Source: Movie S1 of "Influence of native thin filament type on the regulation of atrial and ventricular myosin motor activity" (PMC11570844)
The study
The authors purify native thin filaments (actin carrying the regulatory proteins tropomyosin and troponin) and full-length myosin II from the same small pieces of rabbit heart, atrial or ventricular, and test them together in an in vitro motility assay at different calcium concentrations.

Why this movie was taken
It is a representative recording of the assay. Ventricular thin filaments, labelled with rhodamine-phalloidin (white), lie on a chamber surface coated with ventricular myosin; the myosin is not labelled. Buffer contains 2 mM ATP, at about 22 °C. Left panel, "Low [Calcium]": pCa 6.48 (332 nM free calcium). Right panel, "High [Calcium]": pCa 5.89 (1.3 µM free calcium). TIRF microscopy, recorded at 5 frames per second (0.2 s apart) and presented at 50 frames per second; no clock is printed, and it is not stated whether every recorded frame is in the file. Scale bar 5 µm.

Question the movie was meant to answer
How do the thin filaments behave on the myosin surface at each of the two calcium concentrations?

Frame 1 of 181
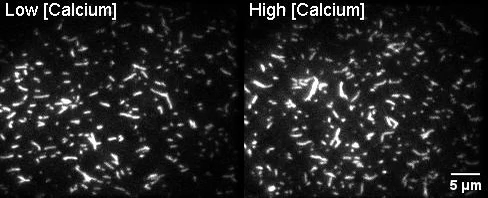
Each bright rod is a ventricular thin filament: an actin helix carrying tropomyosin and troponin, made visible by rhodamine-phalloidin bound to the actin. Beneath the rods lies an unlabelled bed of ventricular myosin, whose heads hydrolyse ATP and can push the filaments along. In the heart, calcium binding to troponin C releases troponin I's hold on actin and lets tropomyosin shift, exposing myosin sites; bound heads then help hold tropomyosin aside. Sliding in this assay therefore reports how far the thin filament is switched on. The experiment compares the same proteins at 332 nM and 1.3 µM free calcium, with ATP present in both, so regulation rather than fuel should set any difference.

At this moment filaments lie close to the myosin surface in both conditions, within the thin TIRF layer, at broadly similar density and in mixed orientations. Many are about 1 µm long, as expected for cardiac thin filaments, alongside shorter fragments. The longer, brighter and branched shapes, such as the forked one in the high-calcium close-up, are probably several filaments overlapping or bundled.

Calcium has not visibly changed how many filaments are held at the surface. A single frame cannot show whether they are sliding, so their activation state is still unknown.

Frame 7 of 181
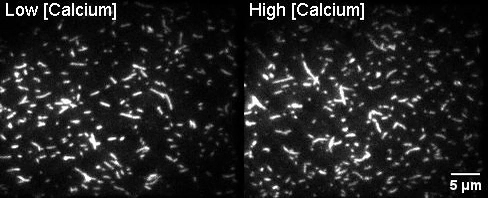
At 1.3 µM calcium the thin filaments are switched on and ventricular myosin is driving them, while at 332 nM nearly all stay where they were. In high calcium, a curved filament runs lengthwise through its own bend, straightens and ends up a few micrometres away. Neighbours head in different directions, which argues against flow or stage drift and for heads pulling each filament according to its own polarity. The thick shape above centre loosens as a long filament extends from it, and the forked shape separates and rearranges, supporting overlap rather than fixed branching.

In low calcium, even the long bent filament and the bright clusters keep their places, with only a few short filaments shifting. ATP is present, so troponin and tropomyosin are probably limiting productive myosin binding. What holds these filaments to the surface without sliding is not shown; weakly bound heads are one possibility. The sliding filaments advance in steps of two sizes, one about twice the other, so consecutive frames are probably one or two recorded intervals apart and this stretch lasts about 2 s. On that reading the filaments slide at roughly 1 µm/s.

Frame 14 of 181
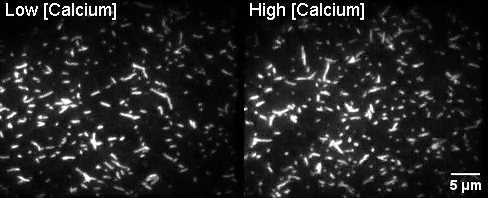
At high calcium, sliding continues: myosin heads pull each thin filament along its own length, and its front end sets the route. One filament below the centre-left of the field moves several micrometres, its leading end bending into a new heading and the rest following. A neighbour above it also travels leftward, then its front turns upward through roughly a right angle, while a nearby long filament runs in nearly the opposite direction. In motility assays generally, heads pull actin pointed end first, and the free front wanders until the next head catches it while heads behind hold the body on its track. That probably explains these turns. Continued travel without visible stalling in the filaments I followed suggests they stay activated along enough of their length. A faint short fragment stays put among the movers, arguing further against drift.

At low calcium, the long bent filament and most others remain fixed, but inhibition already leaks. In the upper left one short filament slides about 1 µm around a bend, a rod near the left edge folds and creeps, and one member of the star-shaped cluster swings away from its partner. A few filaments are probably activated enough for slow sliding.

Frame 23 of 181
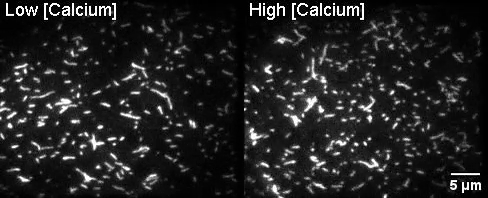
At 1.3 µM calcium, nearly all the thin filaments keep sliding, but a few local attachments still hold. A long filament in the branched group left of centre runs out lengthwise, flexes into a wave and curls upward, leaving the group in pieces. That confirms overlap there. Above it, another filament folds into a hook and then opens out, probably because its front turned sharply while heads further back kept pushing; two filaments crossing could contribute.

A short, thick rod below the branched group barely travels, and the cluster at its left edge changes shape almost in place. Activated filaments can therefore stall locally: the rod and cluster may be held by heads that do not detach, by surface contacts, or by filaments of opposite polarity pulling against each other. My earlier mention of no visible stalling applies only to the filaments I followed.

At 332 nM, the long bent filament stays fixed, but slow lengthwise sliding goes on in a few. A rod near the left edge advances a micrometre or so toward a resting neighbour, and one filament of the star-shaped cluster reaches further out as a side arm. Inhibition is strong but incomplete.

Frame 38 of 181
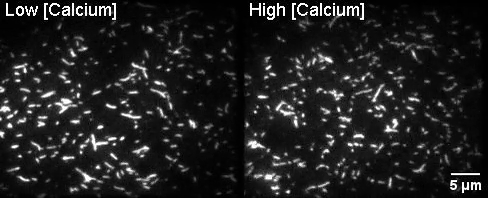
At 1.3 µM calcium, ventricular myosin keeps nearly every thin filament sliding, and the exceptions look like faults of individual filaments rather than lost activation. The stalled thick rod stays put while other filaments run up against it, overlap it and move off, so heads around it are working. That points to something holding the rod itself, such as a non-cycling head or surface contact. A filament that appears to leave the left-edge cluster meets no such hold: it travels lengthwise for several micrometres toward the rod. Another rod, right of centre, only creeps along its axis while its neighbours rearrange, perhaps slowed by drag from a few attached heads.

At 332 nM, most filaments hold position, but a few make slow directed slides. The rod from near the left edge runs onto its resting neighbour, so that the two look like one thick rod. A filament above it glides about 2 µm toward the cluster left of centre, and one arm of the star lengthens as its filament slides out. These runs are slower than most at high calcium, consistent with fewer or briefer productive myosin attachments through incomplete inhibition.

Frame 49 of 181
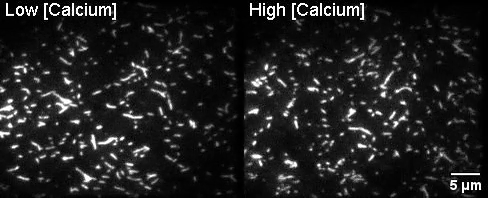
At 1.3 µM calcium, myosin separates entangled thin filaments by pulling each one its own way. The branched group left of centre ends as separate movers: one filament slides lengthwise several micrometres toward the left edge, while another turns upward and then bends left along a smooth arc. The left-edge cluster shrinks and disperses, so its hold was temporary, which fits crossed filaments pulling against each other better than permanent anchoring. The short thick rod still does not travel. Filaments skirt the empty patch beside it, perhaps because few working heads lie there.

At 332 nM, a few filaments continue directed slides. The rod that had overlapped its resting neighbour slides on past it, and its front reaches 2–3 µm further into the cluster left of centre. One arm of the star creeps off a micrometre or two, leaving a gap. The long bent filament stays put, so length alone does not decide. Some filaments are activated for many seconds while those they pass remain inhibited.

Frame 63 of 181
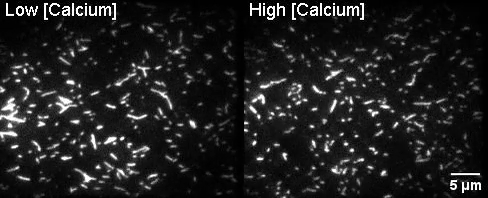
At 1.3 µM calcium, ventricular myosin keeps thin filaments moving through turns and collisions, and a long stall ends. The short thick rod, held in place until now, lets go and slides about 4–5 µm along the rim of the empty patch at roughly 1 µm/s, like its neighbours. Its filament was therefore still able to be driven; whatever held it, perhaps a slowly detaching head or a surface contact, gave way. A long filament right of the branched group's former site slides leftward, bends into an L as its front turns upward, then pulls its tail through the corner. Heads probably work along both arms, so activation seems to span much of the filament. Crowding is temporary: filaments gather again at the left edge, then one draws out lengthwise. Filaments now enter the empty patch, weakening the case for a lack of working heads there.

At 332 nM, most filaments hold position. The rod that ran into the cluster left of centre draws its tail off the resting neighbour and merges with the cluster, while that neighbour stays behind. The left-edge group slowly rearranges and thickens. Activation is confined to a few filaments, but those can slide for many seconds.

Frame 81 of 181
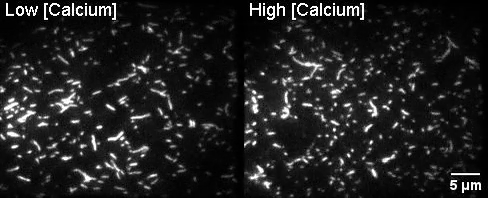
At 1.3 µM calcium, ventricular myosin keeps the thin filaments sliding, but where they can travel seems to depend on the myosin bed. A faint filament crosses the empty patch and leaves it, after which the patch stays almost bare while filaments crowd and turn along its rim. Some line up along its upper edge, and a curled group later gathers there. I dismissed a shortage of working heads there too quickly: sparse heads could let filaments turn aside or escape the TIRF layer, although chance traffic is possible. A ring-like tangle near the left edge forms and then breaks up, so crowding still does not trap these filaments.

At 332 nM, most filaments stay put. The left-edge group slowly opens into separate rods, which fits intermittent head binding. The long bent filament finally changes, becoming thinner and sharply kinked with a possible gap. Myosin may have broken it or drawn an overlapping filament off it.

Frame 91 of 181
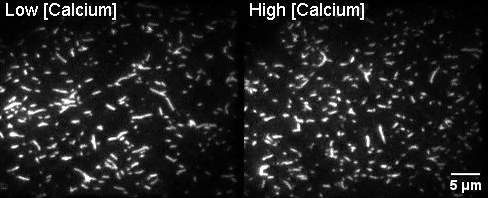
At 1.3 µM calcium, ventricular myosin pulls another tangle apart along its members' own axes. The curled group on the upper rim of the bare patch opens into a branched shape and splits: one filament turns and slides toward the left edge, while the rest bends down into the patch. A short rod also glides about 4 µm rightward into the patch without stopping, which needs working heads there. That weakens my sparse-myosin explanation again, and chance traffic may account for much of the bareness. Two filaments near the centre run side by side, but one advances roughly twice as far, so local attachments or drag probably set pace even when calcium is the same.

At 332 nM, a rod slides about 2 µm out of the left-edge group toward the cluster left of centre, passing neighbours that do not move. Crossed filaments in the lower centre come apart into separate rods, while most others hold position. The long bent filament looks continuous again, then its lower arm starts to draw away at the bend while the forked upper part stays put. Two filaments overlapping end to end fit this better than one breaking, though breakage is not excluded.

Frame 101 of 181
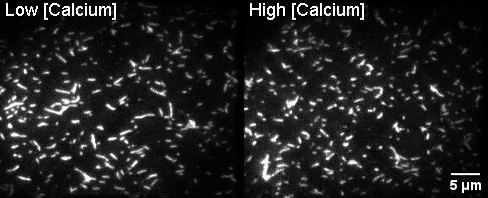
At 1.3 µM calcium, ventricular myosin sends activated thin filaments through a cycle of meeting, jamming and parting. The two filaments I compared earlier now diverge: the long one slides on down and outward to meet another in a fork, while the short one appears to turn a sharp corner and head the opposite way. The angular group left of centre converges, crosses and separates. Just above it, several filaments collect into a cluster that barely travels, probably because their heads pull in opposing directions. The left-edge tangle opens, then a bright L forms there.

At 332 nM, more filaments slide than before, though most still hold position. The rod from the left-edge group glides on without a visible stop, covering about 3 µm in about 3.5 s to reach the cluster left of centre. That approaches the speeds at high calcium, so a switched-on filament here can be driven well while its neighbours stay off. The long bent filament parts into two rods with a lasting gap: the lower slides about 1.5 µm down and the upper keeps its length and place. They were probably two filaments overlapping end to end, though a break is possible.

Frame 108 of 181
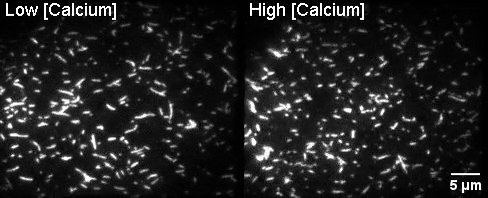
At 1.3 µM calcium, ventricular myosin takes apart the L at the left edge, showing that it was several thin filaments rather than one bent filament. Its thin lower arm comes away as short rods while the thick upright bows into an arc; the arc then shortens, becomes crossed and ends as a compact clump. The fork toward the lower right likewise becomes a crossing pair as its neighbours move off. The cluster left of centre barely travels, yet it first compacts and then draws out. Its filaments are therefore still being pulled, which supports opposing heads over lost activation, although a local anchor is possible.

At 332 nM, the looped cluster left of centre opens because individual filaments slide through it. The rod that came from the left-edge group threads past the cluster's lower side, and another filament draws out from its upper side, while the remaining members stay. Contact with stationary filaments does not stop the runner. The two rods from the long bent filament stay apart, and the Y-shaped group below holds its place, as do most filaments. Inhibition is still dominant there.

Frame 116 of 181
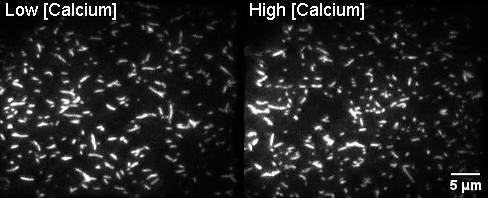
At 1.3 µM calcium, ventricular myosin undoes two jams and makes new ones. The compact clump at the lower left edge opens into a star, then an L, and ends as separate rods. The cluster left of centre also breaks up, with one part running into the left-edge group. Its hold was therefore temporary, making the permanent anchor I left open unlikely and better fitting crossed filaments pulling apart. Toward the bottom centre, rods appear to meet end to end as a long arched body, probably overlapping rather than joined. Short filaments also line up across the upper left, perhaps following a shared lane of working heads.

The crossing pair at lower right loses one member, but the thin filament left behind barely moves. Its stall outlasts the crossing, so something local, such as a non-cycling head or surface contact, probably holds it.

At 332 nM, the rod that ran through the cluster left of centre emerges on its far side, about 2 µm further on, and keeps going. Another rod draws out lengthwise from the compact cluster right of centre, while the Y-shaped group and most filaments stay put. Sliding is selective: a few filaments run under continuing inhibition of the rest.

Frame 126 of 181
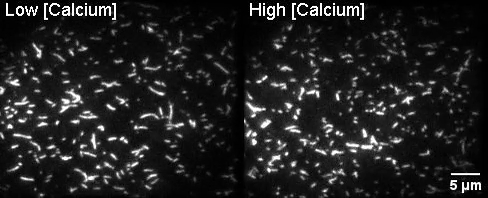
At 1.3 µM calcium, ventricular myosin redistributes the activated thin filaments, undoing old alignments and making new ones. The long arched body soon parts into short rods, confirming that its filaments only overlapped; others then line up along the lower rim of the bare patch. Two rods left of the patch meet, share an arc and end side by side, so contact does not stop sliding. The upper-left row breaks up, weakening my idea of a lane of working heads: chance alignment would do. The lower-right filament I called locally held is released: it bends, slides off along its own length and travels roughly 4 µm, so its hold was temporary and it was still being driven. One short fragment on the patch's left rim stays put throughout, perhaps truly anchored or bound by too few cycling heads.

At 332 nM, the rod beyond the cluster left of centre continues for another 2–3 µm in the same general direction. A second rod slides from the compact cluster right of centre to the foot of an upright neighbour, and the Y-shaped group loosens. Most filaments still hold position, so a few sustained movers coexist with dominant inhibition.

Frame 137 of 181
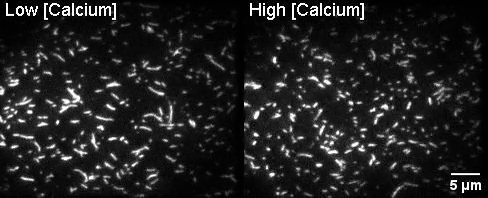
At 1.3 µM calcium, ventricular myosin turns the traffic over so fully that no lasting pattern survives. The filaments lined up along the lower rim of the bare patch briefly form a nearly continuous row, then scatter as separate rods. Rods, probably including the earlier side-by-side pair, now stand upright within the former patch while another gap opens beside them. Heads there can evidently bind filaments, so I now favour chance traffic over sparse myosin. Pace still differs locally: one rod near the left edge creeps only about 2 µm, and two short fragments near the patch's lower right stay put as others pass, probably anchored or reached by too few cycling heads.

At 332 nM, the same rod that crossed the cluster left of centre draws clear of a filament it had overlapped and advances about 3 µm more, still at nearly 0.8 µm/s. Its run has lasted many seconds, so it is not a brief activation. Another rod draws out across the foot of the upright filament. Most filaments stay put, including those beside the runner, so activation differs from filament to filament under one calcium level.

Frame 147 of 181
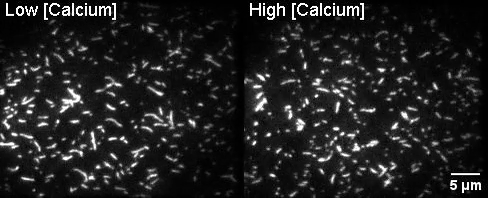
At 1.3 µM calcium, ventricular myosin keeps steering the activated thin filaments from their front ends. The two upright filaments in the former bare patch show this best: the lower folds into a hook, opens out and travels roughly 3 µm up across the patch, while the upper bends into an arc and seems to turn left. Below them, a filament slides rightward about 3 µm before its front curves upward. The hook's rapid recovery fits a front briefly slowed or turned while heads behind kept pushing. The two short fragments right of the patch still do not move, so local holding persists despite activating calcium.

At 332 nM, the long-running rod, now near the centre, advances another 1–2 µm but more slowly, at about 0.5 µm/s, and another slides further into view at the lower-left edge. The rod across the upright filament's foot slides on about 1 µm past it. The upright filament itself, the lower half of the former long bent filament, had rested for more than 10 s and now starts to shift downward, so one filament can switch between rest and sliding. The cluster left of centre and most filaments stay put.

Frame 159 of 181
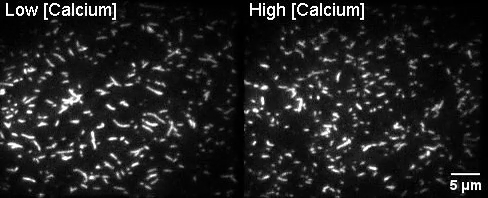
At 1.3 µM calcium, ventricular myosin can carry one thin filament straight through traffic while slowing another. The filament that recovered from its hook goes on roughly 5 µm along its own axis without stalling. It crosses a filament lying across its path without being turned, so heads probably keep working along its length and the crossing adds little drag. Below it, the arched filament straightens and then glides only about 2 µm, with neighbours overlapping it, so pace still varies at one calcium level. Farther left, a curved filament hooks sharply downward and ends in a crowded group, probably because its front turned while heads behind kept pushing.

At 332 nM, the upright filament right of centre slides down 1–2 µm after its long rest and becomes part of a fork. The long-running rod near the centre, now curved, moves nearly 2 µm lengthwise at about 0.4 µm/s, roughly half its earlier pace. The cluster left of centre and another upright filament below it stay put, so these are individual slides rather than drift. The start after a rest and the slowing fit activation that varies along and between filaments, under dominant inhibition.

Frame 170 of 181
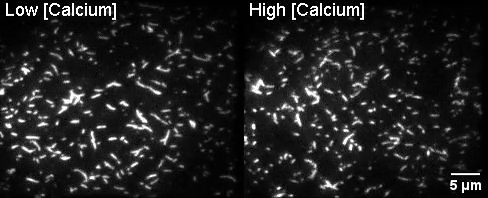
At 1.3 µM calcium, ventricular myosin keeps pulling activated thin filaments into and out of jams, and one curls up almost where it lies. A rod right of the bare area folds its front into a hook, tightens into a loop, then opens and ends nearly straight close to its starting place. Its front was probably held while heads behind kept pushing, until the hold released; an overlapping second filament could contribute. At the upper-left edge, separate rods gather into a thick cluster that persists, while a neighbouring cluster condenses and draws out into an S. Toward the lower right, several filaments line up end to end, then scatter. The bare area left of centre is again mostly skirted, so I would leave sparse myosin and chance traffic both open.

At 332 nM, the long-running rod covers another 2–3 µm and enters the group on its right, which rearranges into a V. Since it left the left-edge group it has crossed about 20 µm in about 30 s, averaging some 0.65 µm/s, slower than the usual 1 µm/s at high calcium but sustained. The formerly resting upright filament slides on out of the nearby fork. The cluster left of centre and the upright filament below it stay put, so such sliding remains confined to a minority.

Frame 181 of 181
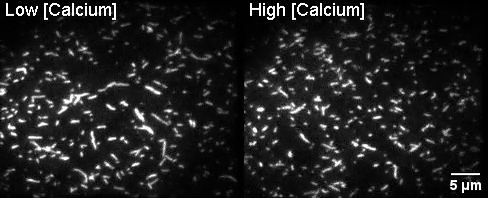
At 1.3 µM calcium, ventricular myosin keeps the activated thin filaments sliding to the end. I called the upper-left thick cluster persistent, but it opens into a C, splits and scatters as rods, while the neighbouring S also breaks up. Meanwhile a filament glides about 3 µm into the bare area, bending near midway and continuing on a diagonal. Working heads clearly reach there, although fewer heads than elsewhere remain possible.

At 332 nM, a few filaments still slide. A rod right of the cluster left of centre advances 1–2 µm, making a long, bent, probably overlapping line, and the once-resting upright filament slips about 2 µm further down into a new fork. The V's left arm shortens because the long-running rod slides onto its partner, while the lower upright filament and most others stay put.

Overall, calcium mainly changes how many filaments slide at any time: nearly all at 1.3 µM, a minority at 332 nM. That minority is also mostly slower, but it includes runs lasting tens of seconds, not only short slides. This fits tropomyosin and troponin limiting productive myosin binding, since both conditions have ATP.

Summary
Ventricular myosin, fixed to the surface and fuelled by ATP, pulls thin filaments along their own axes when troponin and tropomyosin permit productive head binding. Calcium is known to relieve this inhibition through troponin C; in other work, lower calcium makes single myosins bind regulated thin filaments less often, with little change in how long they stay bound (PMC5431769). Filaments advance in a repeating pattern of one small and two double steps, so the file probably skips recorded frames and spans about 60 s; times below assume this. At frame 1 both conditions hold filaments at similar density. By frame 7 (2 s), most filaments at 1.3 µM calcium are sliding in different directions. They continue to frame 181 (60 s), turning front first, crossing, jamming and parting. Some stall locally and are released: a thick rod held until frame 49 (16 s) then slides away at about 1 µm/s. At 332 nM, most filaments rest, but a few slide from the first seconds. One leaves the left-edge group near frame 81 (27 s) and crosses about 20 µm by frame 170 (56 s). The long bent filament parts into two rods by frame 101 (33 s); the lower one rests for over 10 s, then slides again from about frame 143.

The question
At 1.3 µM calcium nearly all filaments slide almost continuously, typically at about 1 µm/s. At 332 nM most stay put at any moment, and the few steady movers go mostly at about 0.4 µm/s, some up to 0.8. Followed filaments spent roughly 88% of the time at rest at 332 nM and 17% at 1.3 µM. Over a few seconds 76–96% of low-calcium filaments keep their place, against under 20% at high calcium; by the end about 40% of the first low-calcium pattern remains, against about 3%. Frames 1, 7 and 38 show the contrast; frames 81–170 show that low calcium is not arrest. The movie answers clearly in kind. The numbers are approximate: the timing is inferred, crowded filaments are hard to follow, and there is one field per condition. It cannot give calcium sensitivity, identify the molecular step or compare atrial with ventricular proteins.

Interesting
1. At 332 nM, one filament runs about 20 µm in 30 s past static neighbours (frames 81–170), and another rests, then starts (frames 103–181). On regulated thin filaments near half activation, regions of bound myosin are known to form and collapse (PMC8476120), which could give starts and stops; the long runner may instead lack full regulation. The runs are clear; the cause is uncertain. Tracking run and pause times at very low calcium would help: filaments lacking regulation should still slide there.

2. Low-calcium filaments stay at the surface without sliding (most landmarks, frames 1–38). Weakly bound heads, non-cycling heads or surface contacts could hold them. I am confident in the retention, not the mechanism. Vary ionic strength, remove non-cycling heads, or omit myosin.

3. At 1.3 µM, tangles form and dissolve (frames 101–116; 170–181), and single filaments stall and then go (frames 23–63; 112–126), while some short fragments stay put. Opposing polarities probably cause the jams; local holds that give way probably cause the stalls. My confidence is moderate for jams and low for the nature of the holds. Polarity-marked filaments and fluorescent myosin could test both, and show whether the bare area lacks heads.

